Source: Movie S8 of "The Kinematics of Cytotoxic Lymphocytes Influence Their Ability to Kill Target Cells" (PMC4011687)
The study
The authors put mouse CD8+ T cells on cultured primary mouse keratinocytes, usually loaded with the ovalbumin peptide SIINFEKL, and use long time-lapse imaging to study T cell movement, contact with targets and cell death.

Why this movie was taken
It is an example of the co-culture assay, and its field is also used to show how cells are detected by software. It is a single panel merging brightfield, green and red channels, apparently by widefield epifluorescence. T cells carry EGFP (green; small, about 7 µm in the software settings). Red is SR-FLIVO, a dye in the medium that fluoresces when caspase-3 is active, used as a sign of apoptosis; it can label either cell type. Keratinocytes have no EGFP and are larger (about 17 µm). The caption does not give the T cell source, peptide dose or frame interval; the paper's assays generally ran 30 h with images every 12-15 min. No clock is printed. Scale bar 50 µm.

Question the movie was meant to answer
How do the T cells behave around a keratinocyte, and what happens to each cell over time?

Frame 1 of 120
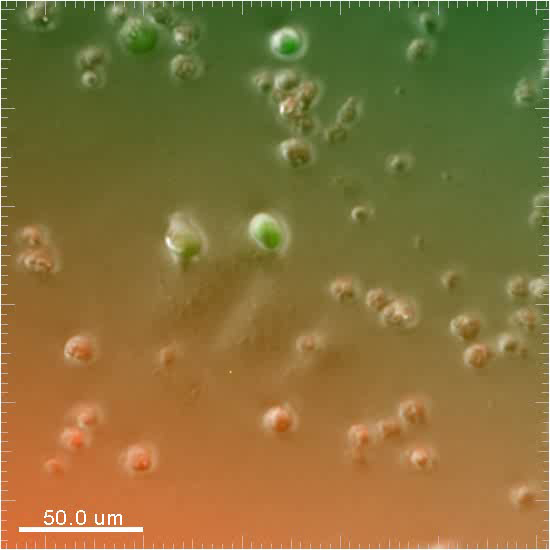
This co-culture pairs CD8+ T cells, marked by EGFP, with skin keratinocytes that usually display SIINFEKL on MHC class I. In other work, a T cell whose receptor recognises that complex stops crawling, forms a synapse and delivers perforin and granzymes or engages Fas, so the target activates caspase-3. SR-FLIVO should report that step in either partner, so the assay can ask whether contact kills the keratinocyte, the T cell, or both, and how long each takes.

At the start, two broad, thin cells, probably well-spread keratinocytes, lie edge to edge. The central one shows faint ridges. Its neighbour is flatter still, with a granular thick middle and a rim so thin that only a faint arc marks it. Two EGFP-positive T cells sit over this second keratinocyte: one is smooth and oval, the other irregular, with a dimmer body and a narrow extension toward the central cell. One frame cannot establish a synapse or movement. Only a few other cells hold clear EGFP. The many small, granular cells without it are probably dead or dying lymphocytes, and many stand out in SR-FLIVO above the uneven background, so they died before any killing seen here. Neither keratinocyte shows a distinct caspase signal.

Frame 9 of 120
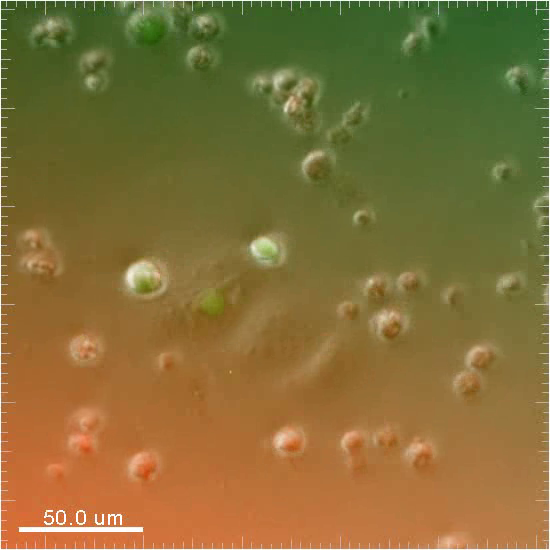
A T cell is now flattening over the second keratinocyte: an EGFP-positive body emerges beside the right-hand T cell, spreads a thin lamella, then moves inward over that keratinocyte's thick middle without the bright halo of a rounded cell. The flattening suggests integrin-based adhesion, on top of the target or squeezed beneath it; this view cannot tell which, or whether the T cell receptor is engaged.

A rounded EGFP-positive cell remains where the right-hand T cell was, so two bodies now occupy the place where one was obvious. They may have overlapped at first, or one cell may have stretched into two parts; division is possible, but no clear cleavage is visible. The T cell that was higher in the field does not explain the extra body, because it drifted outward and left the view. The left-hand T cell changes from irregular to round and shifts about 20 µm along the same keratinocyte, briefly carrying a granular fragment, so its contact is not a fixed arrest.

Both keratinocytes stay spread, the central one's ridges shifting, with no distinct SR-FLIVO signal: contact has not yet produced visible death.

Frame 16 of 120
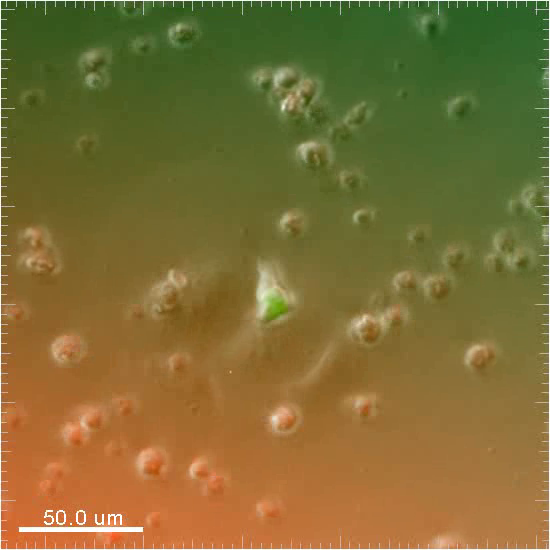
The first clear loss in this encounter is a T cell, not a keratinocyte. The left-hand T cell rounds up and keeps its EGFP until frame 12, then loses EGFP and halo within one frame and becomes a granular cluster at nearly the same spot, on the second keratinocyte. Its membrane probably failed and let EGFP leak out, which supports reading the field's similar granular bodies as dead lymphocytes. The fresh remnant has almost no SR-FLIVO signal, far less than the older granular bodies, so caspase-3 need not have driven this death; one example cannot show that target contact caused it.

The flattened body withdraws as the right-hand EGFP body abruptly enlarges and becomes two-lobed, so the two have probably joined, whether as a pair of T cells or as parts of one. The joined body stretches and turns, then ends as a wedge about 20 µm closer to the central keratinocyte, EGFP concentrated at the inward end and a pale tail behind. That resembles a polarised crawling cell with a uropod, though the tail could be a second cell, now dim. Both keratinocytes remain spread, without distinct caspase signal.

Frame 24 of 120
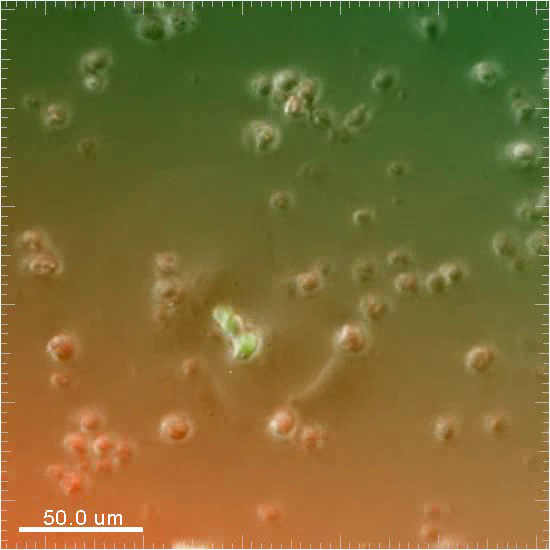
The EGFP-positive T cell material is staying on the keratinocyte while repeatedly changing shape, so the contact is active but not a fixed, rounded arrest. The pale tail first draws in, leaving one compact oval body. That body then puts out blunt lobes in several directions, which points to live actin and myosin remodelling rather than the passive fading of the T cell that died earlier. It ends as two EGFP-positive lobes joined at a narrow waist. Two overlapping T cells sliding apart, a division, or one constricted cell could all give this, and no clear cleavage sequence settles it.

Net movement is only about 20 µm, perhaps over 1.5-2 h if the paper's usual interval applies. T cells crawling freely usually cover far more, so adhesion, possibly with antigen recognition, is probably holding them here.

The keratinocyte is also alive: its ridge beside the neighbouring rounded cell sharpens and shifts outward, probably a ruffle or edge fold. It remains spread, with no distinct SR-FLIVO signal.

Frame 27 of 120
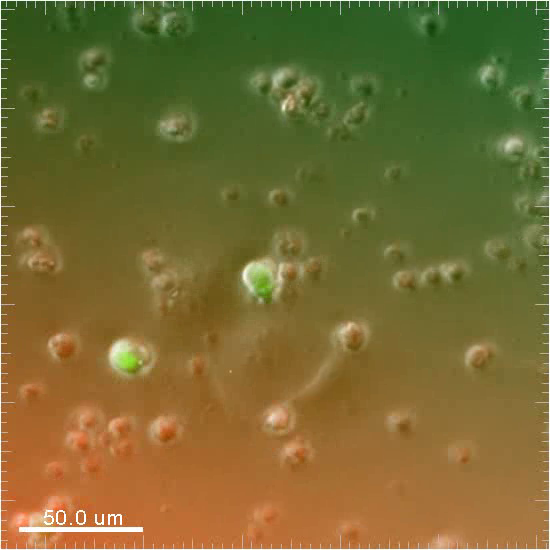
The contact has loosened without killing either keratinocyte. The two-lobed EGFP-positive body becomes one smooth, plump cell and shifts a little over 20 µm back toward the second keratinocyte, as if it had pulled in its lobes and detached from much of the surface. Its total EGFP barely changes as the lobes merge, so no second T cell seems to have crawled away; one constricted cell, or a pair still pressed together, fits better than a completed division.

A second EGFP-positive T cell appears below the central keratinocyte with its body facing inward and pale tails trailing outward. That polarity suggests it came from outside the field. It then covers nearly 60 µm in one frame, roughly 4-5 µm/min if the usual interval applies, its tail still behind it, consistent with an actin-driven front and contractile uropod. It slows and rounds up short of the central keratinocyte's visible edge, so it pauses without spreading on that target.

The central keratinocyte keeps its ridge and spread form, with no distinct SR-FLIVO signal.

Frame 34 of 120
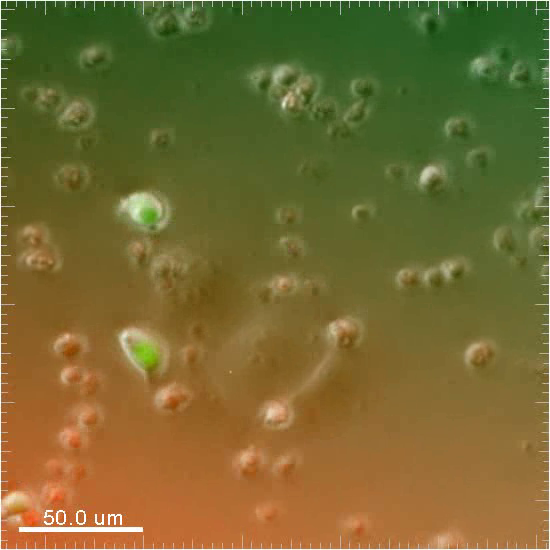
The first T cell crawls off the central keratinocyte and across the second one, leaving both alive. It bends into two lobes, then stretches and covers nearly 40 µm in one frame, about 2.5-3 µm/min at the usual interval. It finally compacts into a single body with a short process, just beyond the granular remains of the first dead T cell. The second keratinocyte's faint outer arc lies beyond this spot, so the T cell is probably still over its thin lamella and has changed target rather than left one. Some dead granular cells drift nearly as far, but this cell's reversals and reshaping point to actomyosin-driven crawling. It has probably not held a stable synapse on either keratinocyte, though a hit already delivered could still act later.

The second T cell stays put and repolarises from round to teardrop, EGFP concentrated toward the central keratinocyte and a pale end trailing away. It lies perhaps 15-20 µm from that target's visible edge.

The central keratinocyte keeps its spread form and ridges, and neither keratinocyte shows distinct SR-FLIVO signal.

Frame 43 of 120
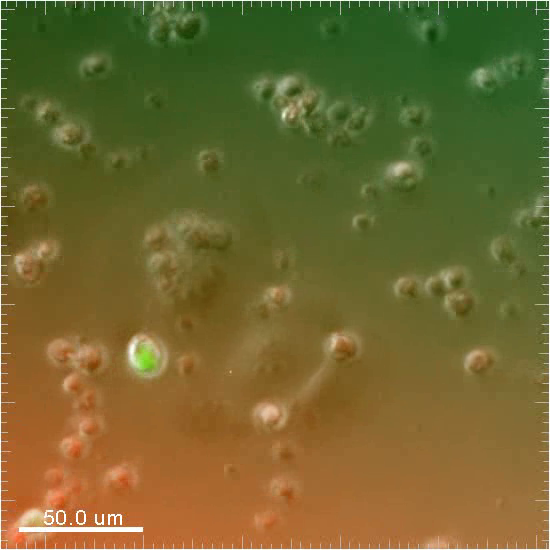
A second T cell has now died before any visible keratinocyte death, and again over the second keratinocyte. It turned back about 15 µm toward the granular remains of the earlier dead cell, stretching and bending into two lobes while still EGFP-bright. Then, within one frame (12-15 min at the usual interval), EGFP and the bright halo vanish, leaving a flat, dull ghost of similar length almost where the cell had been, which becomes granular. Such an abrupt loss suggests membrane rupture and leakage of cytosolic EGFP. The ghost carries only a trace of SR-FLIVO signal, several times weaker than the older dead bodies nearby, so caspase-3-driven death is not shown, though brief activity could be missed. Fratricide, activation-induced death or culture stress remain possible.

The second keratinocyte is now easier to see: its rough, granular thick middle lies beneath the dead cells, inside the broad faint arc of its lamella. It stays spread.

The T cell below pulls in its pale tail and rounds to an oval almost in place. It has lost polarity but keeps EGFP, so its membrane is probably intact. The central keratinocyte retains its ridge and spread form, with no distinct caspase signal.

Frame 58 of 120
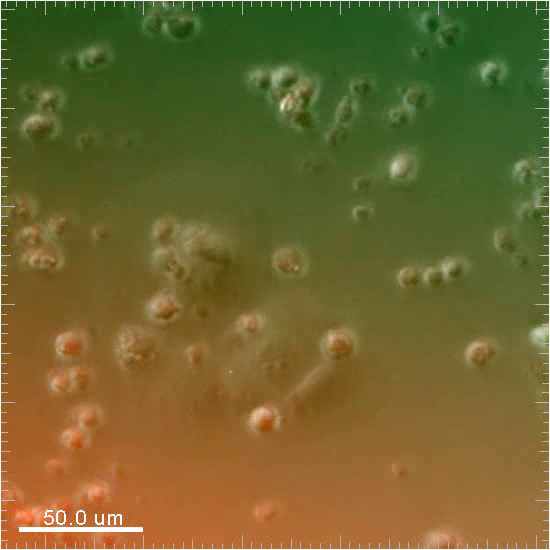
The EGFP-bright T cell nearest the central keratinocyte has died, making three T cell losses around these targets with no visible keratinocyte death. It stayed almost in place for about 10 frames (2-2.5 h at the usual interval), rounded and making only small shape changes. EGFP filled one side of the bright body, perhaps because a swollen, EGFP-poor region or an adjoining cell occupied the other. Then, between frames 53 and 54, EGFP and the halo disappeared, leaving a flat, granular remnant with very little SR-FLIVO signal. This repeats the earlier pattern and fits membrane rupture without strong caspase-3 activity. At the far corner of the field, another EGFP-positive T cell loses its halo and then its EGFP at about the same time, well away from the central keratinocyte.

An EGFP-free granular cell lay against the nearer T cell for several frames beforehand; one encounter cannot show cause. Because this T cell showed no clear, sustained contact with the central keratinocyte while rounded, culture stress or earlier activation could explain its death as well as the target could.

The central keratinocyte keeps its ridge. Both small rounded bodies at the ridge's ends carry steady, strong SR-FLIVO signal, so they are probably dead cells resting there. At the close, a pale EGFP-positive cell is just entering at the field edge.

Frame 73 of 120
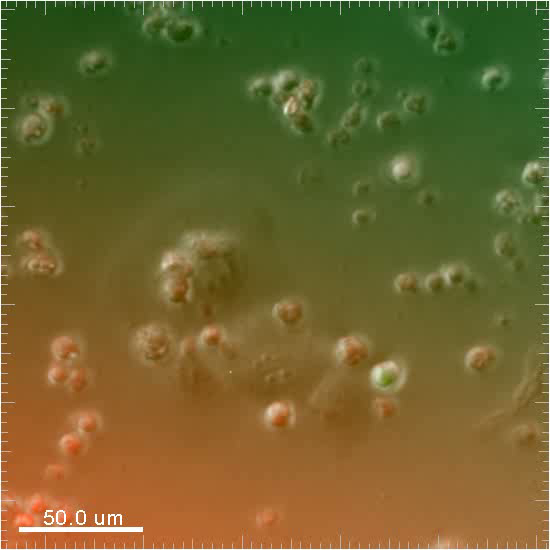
The EGFP-positive T cell that was entering at the field edge now lingers at the central keratinocyte's margin, probing rather than arresting. It covers about 65 µm within three frames, then stays within roughly 20 µm of the small rounded body at the ridge's upper end for the next twelve. There it alternates between teardrop and round, elongates over the keratinocyte's corner with a short tail, then backs off and rounds up, still EGFP-bright. The sharp slowing suggests adhesion or antigen sensing, but the shape cycling argues against a stable synapse, and the rounded body may be what holds it. That body already carried clear SR-FLIVO signal before the T cell arrived, so it is probably a corpse and not a target being killed now.

The central keratinocyte's ridge broadens and shifts outward, as a living lamella would, without distinct SR-FLIVO signal. The second keratinocyte remains spread, its granular middle still set within a wide faint arc. A thin curved strip, probably the edge or thickened ridge of another very flat cell, appears near the field edge and stays there.

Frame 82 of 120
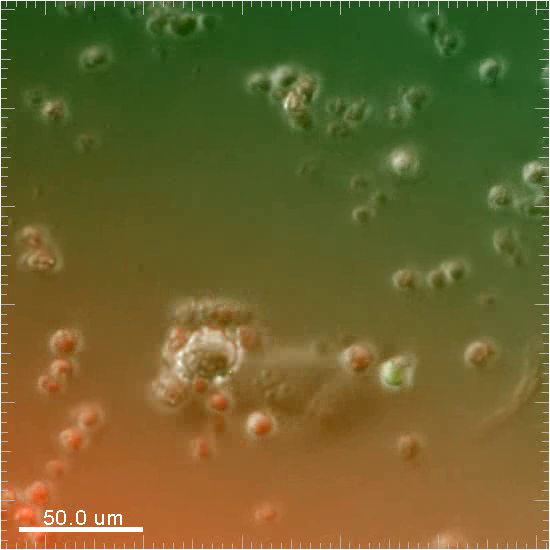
The second keratinocyte suddenly rounds up on the central keratinocyte's flank, with no EGFP-positive T cell touching it. Until frame 80 its granular middle sits within the faint arc of a very broad, thin lamella. The arc is gone by frame 81, and one frame later the body has jumped about 35 µm onto the central keratinocyte's flank, compact and bright-rimmed with a beaded edge. Granular cells gather around it, as if dragged by the retracting membrane. This fits failing adhesions and actomyosin contraction, perhaps with blebbing. Early death, detachment or mitotic rounding are all possible; the rounded body itself shows no distinct SR-FLIVO signal yet, only the dead cells around it do. Earlier T cells crawled and died on this cell, so an earlier hit is possible, but the last EGFP-bright one over its middle was lost at frame 39-40, some 8-10 h before.

The T cell now in view is about 75 µm away, still EGFP-bright and cycling between oval and teardrop beside the small rounded body, so it is not delivering a contact hit here. The central keratinocyte stays spread, nucleoli visible, but its upper edge straightens toward the newcomer, suggesting that the two are mechanically linked.

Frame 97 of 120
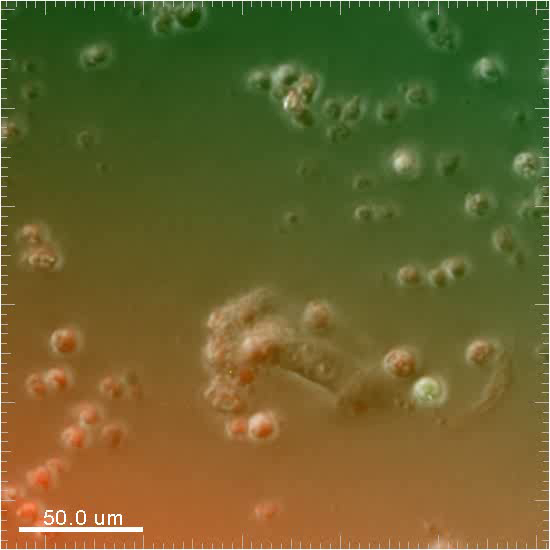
The second keratinocyte has died, and its remains turn SR-FLIVO-positive. It stayed bright-rimmed and blebbed for several frames, with a large clear lobe at frame 85, then at frame 86 lost its halo and collapsed into a dull, granular body that persists. This fits membrane rupture and argues against mitotic rounding, since no daughters appear. SR-FLIVO signal in the body itself is near background while it is rounded, jumps as it collapses, and is about four times higher by frame 97, while the central keratinocyte stays at background. That points to caspase activation at or shortly before the collapse. Non-specific dye uptake by a dead cell is possible, but the ruptured T cells took up little. No EGFP-positive T cell touches it; an earlier hit, Fas signalling or culture stress all remain possible.

The central keratinocyte narrows into a strap with a sharp, concave lower edge, as actomyosin pulls it taut between adhesions. Its nucleolated nucleus shifts roughly 20 µm away from the dead mass, which follows, so it is probably alive and crawling while still attached to the remains.

The T cell cycles between round and elongated shapes, presses against the small SR-FLIVO-positive body and shifts about 15 µm with it, ending round. This supports that body, more than the keratinocyte, as what holds it.

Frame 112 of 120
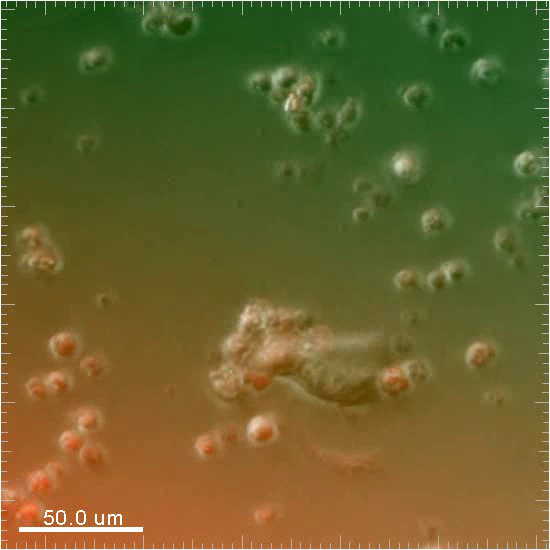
A fourth T cell dies near these keratinocytes, again before any clear death of the central one. By frame 102 it presses against the small rounded body and stays there, round and EGFP-positive, for about eight frames (roughly 1.5-2 h at the usual interval). By frame 107 it has lost its bright optical contrast but keeps EGFP; between frames 109 and 110 the EGFP goes, and a granular ghost remains. This order suggests swelling or cytoplasmic dilution before the membrane fails, with little SR-FLIVO signal in the T cell before or just after.

The small rounded body is strongly SR-FLIVO-positive, but it already was before this T cell came, and it brightens only slightly, as similar bodies do while the background falls. It is better read as an existing corpse than as a target killed by this contact. The remains of the second keratinocyte keep a strong caspase signal.

The central keratinocyte shortens and thickens, its upper edge brightening into a taut fold and its nucleoli becoming less distinct. Contraction probably draws the attached remains inward; this could be continued movement or early detachment, with no distinct caspase signal. The thin curved strip near the field edge sweeps about 75 µm to lie below it, at around 0.3-0.4 µm/min, a pace that suits a flat, slowly migrating cell, probably a keratinocyte, though a displaced membrane sheet is possible.

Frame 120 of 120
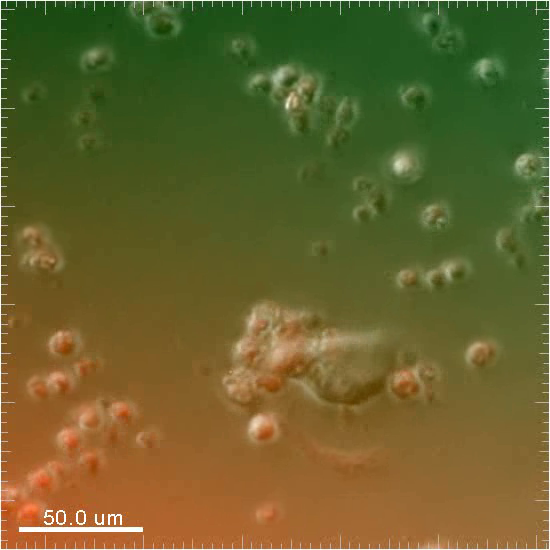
The central keratinocyte reaches the end of the movie without a clear death, but it is still contracting. Over about 1.5-2 h at the usual interval, its tapered far end fills out into a blunt, bowl-shaped edge, and the attached remains shift about 5 µm the same way. Its upper fold fades and returns, which could be ruffling or a change in focus. A short nub on the lower edge may be a retraction fibre; the curved strip below it has stopped moving. The cell is probably rounding as adhesions release and actomyosin pulls, with the membrane still intact and no distinct SR-FLIVO signal, so early detachment or later death remains possible.

The remains of the second keratinocyte hold their strong SR-FLIVO signal beside it, so the reporter works here and the central cell's lack of signal means something. The small rounded body keeps its old signal and the T cell beside it remains an EGFP-free ghost; no EGFP-bright T cell is evident. In this field, four T cells died near two keratinocytes. The one that early T cells crawled over and died on has itself died, long after they had; the central one survives. A contact-dependent kill is therefore possible but not shown.

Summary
CD8+ T cells test keratinocytes by crawling over them; in other work, recognition of peptide on MHC class I stops crawling and triggers killing. Times assume 12-15 min per frame (24-30 h in all). Two broad keratinocytes lie side by side. Early T cells flattened, reshaped and moved over the second keratinocyte and the border between them without a lasting arrest (frames 1-39, first 8-10 h). One T cell died at frames 12-13, the crawler at 39-40, both over the second keratinocyte, and a third at 53-54. Each lost EGFP within one frame and left a ghost with little SR-FLIVO signal, which suggests membrane rupture. The second keratinocyte retracted at frames 80-82 (16-20 h), collapsed at 86 with no T cell attached, and its remains became strongly SR-FLIVO-positive. A fourth T cell lingered by a small body that was already SR-FLIVO-positive and died at 109-110 (22-27 h). The central keratinocyte contracted but showed no clear death or caspase signal by the end.

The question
Partly answered. T cells visit repeatedly, change shape and move on (frames 1-39, 58-109), and four die near the keratinocytes (13, 40, 54, 110). One keratinocyte dies with caspase signal (86); the central one, which T cells also touched, outlasts them at frame 120. The keratinocyte that died is the one early T cells spent most time on, so a delayed kill is possible, but 9-12 h separate the last clear EGFP-positive contact over its middle from its collapse. In melanoma targets, sublethal T cell hits add up only when spaced less than about 50 min apart (PMC8410835), so simple summing of hits fits such a gap poorly; Fas, cytokines or slow caspase death fit better. In similar keratinocyte cultures, fewer than 7% died over 30 h without T cells or without peptide (PMC5814191), and this paper's T cell-free control likewise shows little death, so spontaneous death is less likely but not excluded for one cell. Overlapping thin edges and a single field prevent assigning cause.

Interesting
1. T cells lose EGFP with little SR-FLIVO signal, while older dead bodies and the dead keratinocyte are strongly positive in the same field; the fourth T cell loses optical contrast first. This could be lytic death, or rupture before the dye accumulates. Membrane failure is fairly certain; the route is not. Test with a membrane-impermeant DNA dye, faster imaging, and caspase or necroptosis inhibitors, with and without SIINFEKL.

2. Granular dead cells gather on the second keratinocyte and travel with it (frames 43, 82, 120). Keratinocytes may bind or engulf corpses, or retracting membrane may simply drag them. Accumulation is clear; engulfment is a guess. Test with pH-sensitive dye on T cells, confocal sections, and phosphatidylserine blockade.

3. The central keratinocyte tightens, thickens and contracts after its neighbour rounds and dies (frames 82-120), and a thin curved strip, probably another flat cell, moves about 75 µm to lie below it (frames 94-110). Shared adhesions may transmit tension, or both may respond to one insult, such as released cytokines; a neighbour may also be moving into freed space. Moderate confidence in linkage, low in cause. Test by laser-killing one cell of a pair, with E-cadherin blockade, myosin inhibition and traction measurements.

